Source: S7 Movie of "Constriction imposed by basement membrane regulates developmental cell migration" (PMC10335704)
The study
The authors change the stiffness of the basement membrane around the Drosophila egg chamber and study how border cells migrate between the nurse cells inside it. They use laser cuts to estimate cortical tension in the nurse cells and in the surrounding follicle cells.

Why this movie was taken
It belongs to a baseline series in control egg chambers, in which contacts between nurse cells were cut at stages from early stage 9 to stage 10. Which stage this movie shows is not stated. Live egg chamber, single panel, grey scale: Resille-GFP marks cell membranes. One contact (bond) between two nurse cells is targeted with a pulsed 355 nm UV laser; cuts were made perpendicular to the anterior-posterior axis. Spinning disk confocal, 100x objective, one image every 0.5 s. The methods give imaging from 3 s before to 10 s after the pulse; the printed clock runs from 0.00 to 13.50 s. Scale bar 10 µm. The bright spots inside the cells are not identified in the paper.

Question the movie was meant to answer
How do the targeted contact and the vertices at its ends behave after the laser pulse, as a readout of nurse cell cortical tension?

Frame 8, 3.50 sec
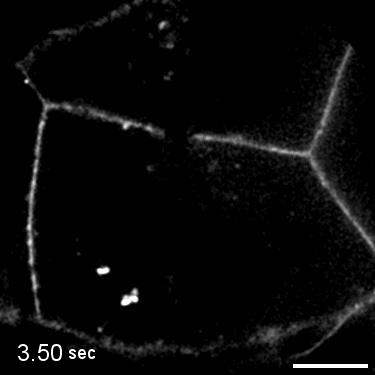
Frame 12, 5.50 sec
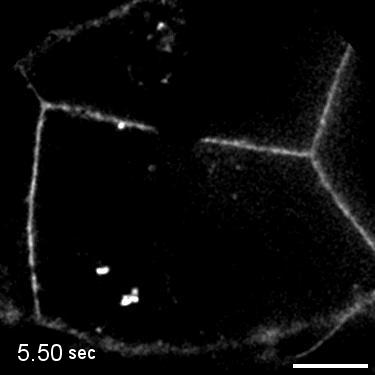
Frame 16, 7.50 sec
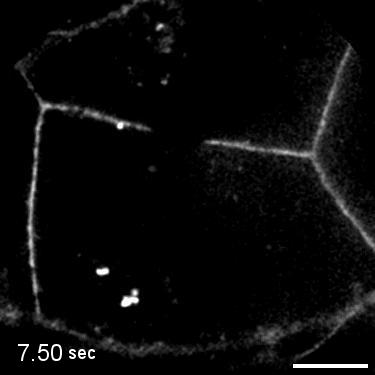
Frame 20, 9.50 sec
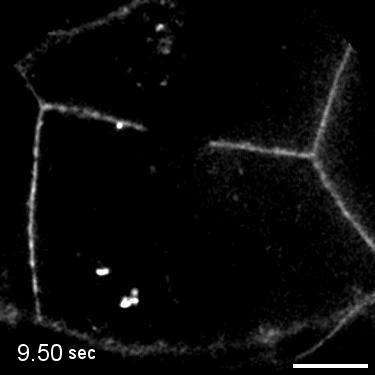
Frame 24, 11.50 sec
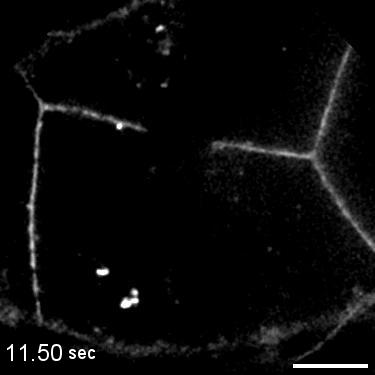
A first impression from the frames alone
Both cut ends swing sideways into the large nurse cell and do not only retreat along the contact line. Frames: before the cut, the far half of the contact bows slightly toward the smaller neighbour. By 3.50 s that bow is gone, and the stump then keeps tilting the other way. At the position of its final tip, membrane lies roughly 1-1.5 µm further into the large cell at 13.50 s than before the cut. The tip of the opposite stump bends the same way by roughly 0.5-0.9 µm. Shared drift of deeper bodies (about 0.3-0.5 µm) explains only part of this. The swing appears to continue after the vertices plateau. Established knowledge: a free end released only from line tension should retreat along its axis, whereas a pressure difference pushes a contact sideways. Inference: the smaller neighbour may hold a slightly higher pressure than the large cell, so the severed sheet acts as a hinged flap. This agrees with neighbour granules moving toward the contact and a small large-cell spot moving away from it. A tilted sheet shifting through the focal plane is the main alternative.

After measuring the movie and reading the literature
Cut cell contact is carried sideways after severing
In the two control laser cuts examined, the loose ends of the severed wall between two large nurse cells not only pulled back but also moved sideways by roughly half to one and a half micrometres at their furthest; a small pressure difference between the cells could explain this, but that was not tested.

What is untested comes first: nothing in these files measures pressure or depth, and only three nurse cell cuts are available, so the cause stays open.

In S7 a contact between two nurse cells was cut at 3.50 s. Its ends pulled back and also moved sideways into the large lower cell. Measured from the line joining the moving vertices and compared with the pre-cut membrane at the same place, the right end moved about 1.1 µm and the left about 0.4 µm; the same measure before the cut repeats within 0.1 µm. The observation is real, strong on one side and weak on the other.

Three details do not hold. The contact was wavy, and at the cut it was displaced 0.2-0.3 µm toward the large cell, not the small one; relaxing a 0.6 µm kink explains about half of the shift at x 235. The swing does not outlast vertex recoil once drift is subtracted. And only 1 of 5 usable large-cell tracks moved away beyond drift, close to the right stump (+1.32 µm); the rest moved 0.27-0.39 µm like the vertices.

The S8 control cut repeats the swing more strongly: the right end went 1.7 µm beyond its old line and kept 1.2 µm, while the left went 0.9-1.0 µm and then returned. The LanB1-RNAi cut, with almost no recoil, showed no swing beyond about 0.25 µm. So 2 of 2 recoiling control cuts swing, each toward the side the contact was already displaced to where it was cut, but one of four ends did not hold.

A small pressure difference pushing a slackened sheet fits this. In S7, 4 of 4 upper spots followed and no large-cell spot approached, whereas passive narrowing should bring contents in from both sides. Yet the one informative large-cell spot may be dragged by the stump, the S8 spots are equally compatible with passive narrowing (3 of 3 lower spots approach; the only receding upper spot faded), and softer surroundings above the small cell could act alike. Sheet tilt is weakened because most of the stump did not broaden and the haze edge stayed put, but it is not excluded.

The paper shows nurse cell cuts in Fig 4, Fig 6 and S5 Fig only as early stills and vertex displacement or velocity, and treats pressure through curvature. Pressure differences between nurse cells are published (PMC7703951). What remains is a description of sideways swing in two control cuts. It could be tested cheaply on the authors' existing cuts by asking whether pre-cut displacement at the cut predicts swing direction.

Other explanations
1. Unequal yielding of the surroundings, or the wound/vapour bubble, with no resting pressure difference (about 0.3). For: the epithelial corner above the small cell moved (-0.42, +0.30 µm) while the basal border did not; the S8 left swing was transient. Against: nothing decisive.
2. Tilted sheet or focus shift (about 0.15). For: pre-cut haze lies on the large-cell side (25-28 versus 8-12 grey levels); the right tip broadens late (FWHM 0.78 to 1.02 µm) and forks. Against: most stump segments did not broaden, the haze edge stayed at x 203-205 while the tip went from 194 to 212, granules kept their brightness. Not excluded without z.
3. Straightening of pre-cut waviness or unequal relaxation of residual stress or bending in the two apposed membranes and cortices (about 0.15). For: explains about half of the shift at x 235, mostly in the first second. Against: in S8 the ends bent further in the existing bow direction rather than straightening.
4. Rigid drift: rejected; displacement ranges from 0 to 1.3 µm, and the chord measure removes it.

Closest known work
Nearest: PMC7703951 (opened, passages): pressure gradient between nurse cells from AFM and contact curvature. Same: pressure differences shape nurse cell contacts. Differs: no cuts of contacts. 
PMC10335704 (source, opened): same cuts, vertex recoil only.
PMC4055627 (opened, passages): Laplace link of curvature, tension and pressure; states its model is not for recoil.
PMC6787039 (opened, passages): compares inferred tension with cuts; attributes curved edges to pressure.
Left as new: only the description of severed nurse cell contact ends moving sideways, in 2 control cuts. Nine searches found no such report, but several returned unrelated fields and the index covers titles and abstracts only: weak evidence of absence.

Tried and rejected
Rigid drift (basal border still; chord-referenced tips). Pure chord rotation (0.3°). Swing outlasting vertex plateau (lost after drift subtraction). Haze as the attached tilted continuation of the stump (its edge did not retract with the tip). First basal-border template included the burnt-in clock and was redone. Not used: track at (213,160), which jumped; granule x tracks, which jumped between lobes; S8 upper track at (182,150), which ran along the retracting stump; weak S8 haze; frame 8 tip heights, blurred in all panels.
Could not be run: z-tilt test, pressure measurement, population of cuts.

